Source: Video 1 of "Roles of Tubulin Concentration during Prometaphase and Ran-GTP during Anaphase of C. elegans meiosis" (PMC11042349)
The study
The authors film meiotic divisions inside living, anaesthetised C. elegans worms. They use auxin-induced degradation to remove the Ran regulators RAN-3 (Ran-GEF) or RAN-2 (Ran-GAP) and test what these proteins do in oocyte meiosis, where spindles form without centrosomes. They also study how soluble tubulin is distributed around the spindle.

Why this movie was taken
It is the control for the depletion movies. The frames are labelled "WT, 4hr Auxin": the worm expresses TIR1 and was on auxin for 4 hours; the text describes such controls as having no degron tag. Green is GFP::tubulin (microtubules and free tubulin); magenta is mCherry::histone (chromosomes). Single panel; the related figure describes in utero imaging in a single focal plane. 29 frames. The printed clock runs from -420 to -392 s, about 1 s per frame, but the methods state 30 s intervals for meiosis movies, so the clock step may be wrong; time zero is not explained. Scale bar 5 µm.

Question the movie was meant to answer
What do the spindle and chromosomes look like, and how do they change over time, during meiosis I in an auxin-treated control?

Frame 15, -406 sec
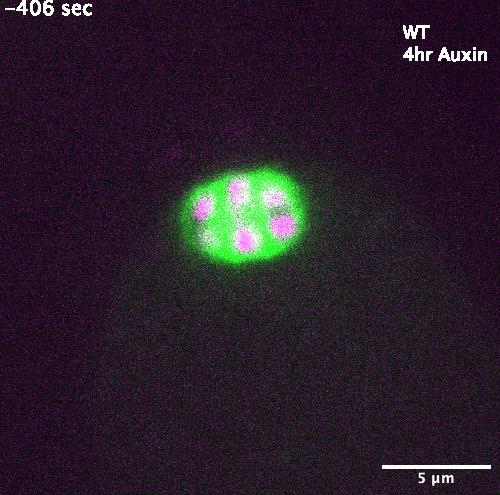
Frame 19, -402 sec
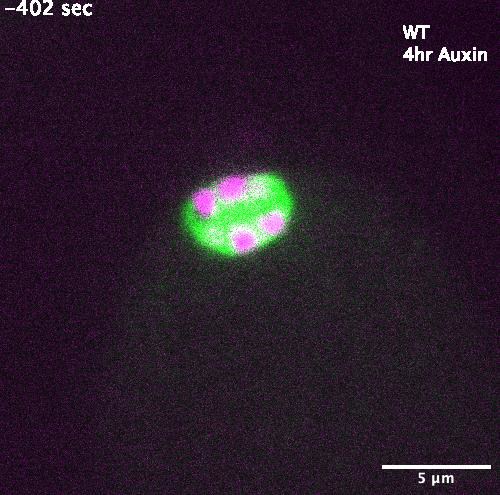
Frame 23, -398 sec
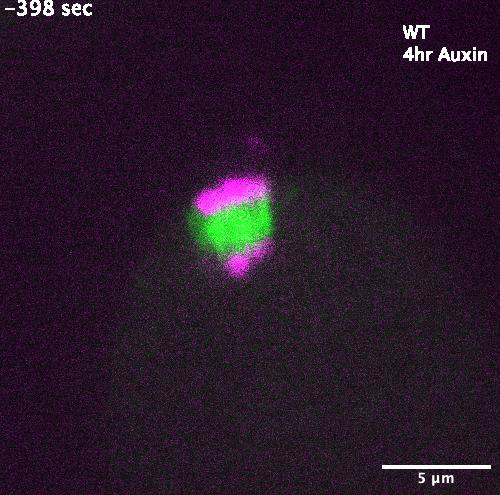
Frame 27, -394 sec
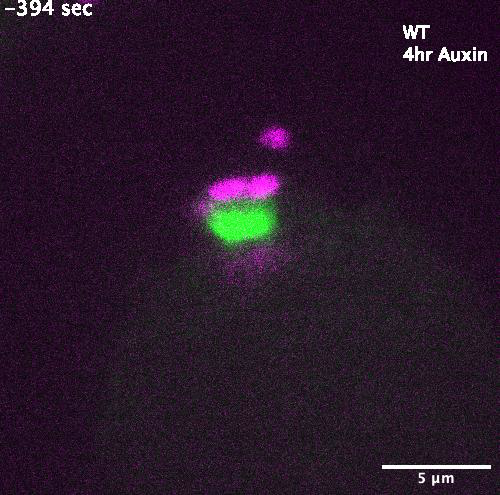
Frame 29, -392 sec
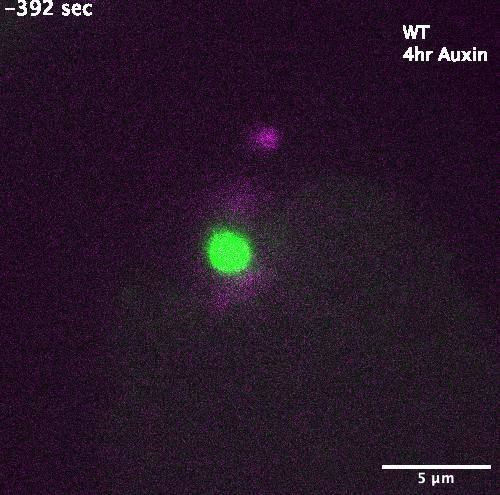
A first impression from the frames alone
Central spindle microtubules pull away from the inner chromosome set first, then collapse into a ball that moves inward. Seen: at frame 26 the GFP::tubulin block spans almost the whole space between the sets (about 3 µm). One frame later it is about 1.8-2 µm long, still touches the cortical set, and leaves a tubulin-poor gap before the blurred inner set. By frame 29 it is a sharp ball about 2 µm across, lying over 1 µm further from the cortical set, while the two blurred sets stay about 4 µm apart. Known: worm oocyte midzones compact as the polar body ring closes. Inference: microtubule ends on the oocyte-side half may be lost first, and the remaining overlap may then be carried inward by the ring. The sets hold their spacing after the block stops spanning it, so the late distance may not need pushing. Caveat: the inner set blurs in the same frame, so tilt could hide microtubules near it.

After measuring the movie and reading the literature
Lopsided spindle shrinkage may be tilt and defocus
In one dividing worm egg the bundle of microtubules between the separating chromosomes shrinks to a ball, but one filmed plane cannot show that it lets go of the inner chromosomes first, because the spindle appears to tip out of focus at that very moment.

Whether microtubules let go of the inner chromosomes first cannot be decided from this movie: it is one spindle in one focal plane, with no depth information and no marker for the contractile ring.

In late anaphase of worm oocytes, microtubules fill the space between the chromosomes bound for the polar body and those that stay. From frame 26 to 29 this block shortens in projection from 2.55 to about 1.8 µm and becomes a near-round ball 2 µm across. That is seen. Tubulin loss at this stage, and a ring constricting between the two sets, are published.

The claim of an inner gap rests on frame 27, where the inner set loses three quarters of its signal. Raw gaps are then equal, 0.63 µm on each side. If 5-10% of green leaks into the chromosome channel, the inner gap is 0.85-0.91 µm, against 0.78-0.80 in frame 26. So it stays the same or grows slightly. The sets do not visibly keep their spacing either: it falls from 4.2 to 3.0-3.3 µm in frame 27.

Tilt explains much. Squeezing frame 26 by the measured ratio reproduces the outer gap and outer-set width of frame 27. A spot outside the oocyte stays equally sharp, so the spindle moved rather than the stage. Defocusing the inner half of two frames made a large false gap in both. In frame 24 a dim inner set came with a lopsided gap that vanished when focus changed in frame 25, though that set was not widened.

Some evidence goes against pure tilt. The inner tubulin edge becomes sharper in frame 27, about twice as steep as either simulation gave, and the leak-corrected gap exceeds what squeezing predicts. True compaction must contribute, and a modest inner-first loss is not excluded. I put tilt, defocus and ordinary compaction together at 65%, and real inner-first loss near 12%.

In other movies the gap is absent in the single event I could measure: anaphase II of Video 2, a RAN-3-depleted worm, leans the other way. It is not a matched control, and its inner set is faint.

The final offset toward the inner set appears in one frame with both sets blurred. That the ring carried it there is untested.

The source paper uses this movie for bipolar spindles. Its late-anaphase panels show midzones reaching both sets and skip the ball; its tomogram figure models ER, not microtubules. I found no report of the asymmetry. Stacks with a ring marker would settle it.

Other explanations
1. Inner-side tubulin really is lost or retracts first. For: sharp inner edge and bleed-corrected gap in frame 27. Against: raw gaps equal; even corrected, the inner gap barely grows from frame 26; 0 of 1 in Video 2. About 12%.
2. Symmetric compaction from both ends, seen at an angle. For: Glen/separation 0.61 to 0.58 (raw), block shape, sharper edges later on both sides. It overlaps the best explanation, and would account for the sharp edge. Its excess over pure tilt is untested. About 15% as the sole cause without important tilt.
3. Stage focus drift alone at frame 27. Against: outside spot unchanged. About 8%.
4. Ball carried inward by the ring by frame 29. Seen: offset toward inner set in 1 of 1 frame, both sets blurred (amplitudes 35 and 47). Untested: ring position. The oocyte outline beside it changes, and ring ingression past the outer set is published. About 35% that the offset is real in 3D; compatible with all the above.
5. Late spacing needs no pushing: not testable without 3D distances.

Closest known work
Nearest opened: PMC5684144 (passages), GFP-tubulin/H2B imaging and tomography of late anaphase I; 26% fall in total microtubule length from mid to late anaphase, spindle breaking apart at the end of polar body extrusion. Same stage and tubulin loss; no inner-first loss in passages read.
PMC7571700 (passages): ring ingresses past the outer pole and one chromosome set, constricts between the sets, and becomes a midbody tube with anillin. Same setting; no tubulin-offset measurement.
PMC8225387 (passages): fewer microtubules in late anaphase; an asymmetry with more short microtubules in the cortical half, most apparent in early and mid anaphase.
PMC10569601 (passage): cortical tension; not on this point.
PMC3201802 and PMC7577052 could not be opened: leads only.
Left as new: only an unproven offset of the tubulin ball toward the inner set, 1 frame.

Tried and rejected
My first draft called the inner-first gap not supported; a check showed that the equal raw gaps depend on assuming no bleed-through, so the verdict is now cannot tell. Per-column gaps were unstable in blurred frames. Intensity was dropped because of saturation and the focus jump at 25; regional green falls from 960k to 614k (frames 26-29), which cannot separate loss from defocus. The simulations (one or two frames, Gaussian blur, plain scaling) are crude stand-ins for a microscope's 3D blur. One script failed on an integer type. Video 2 anaphase I rejected as end-on. The identity of the outside spot is unresolved; it served only as a focus marker.

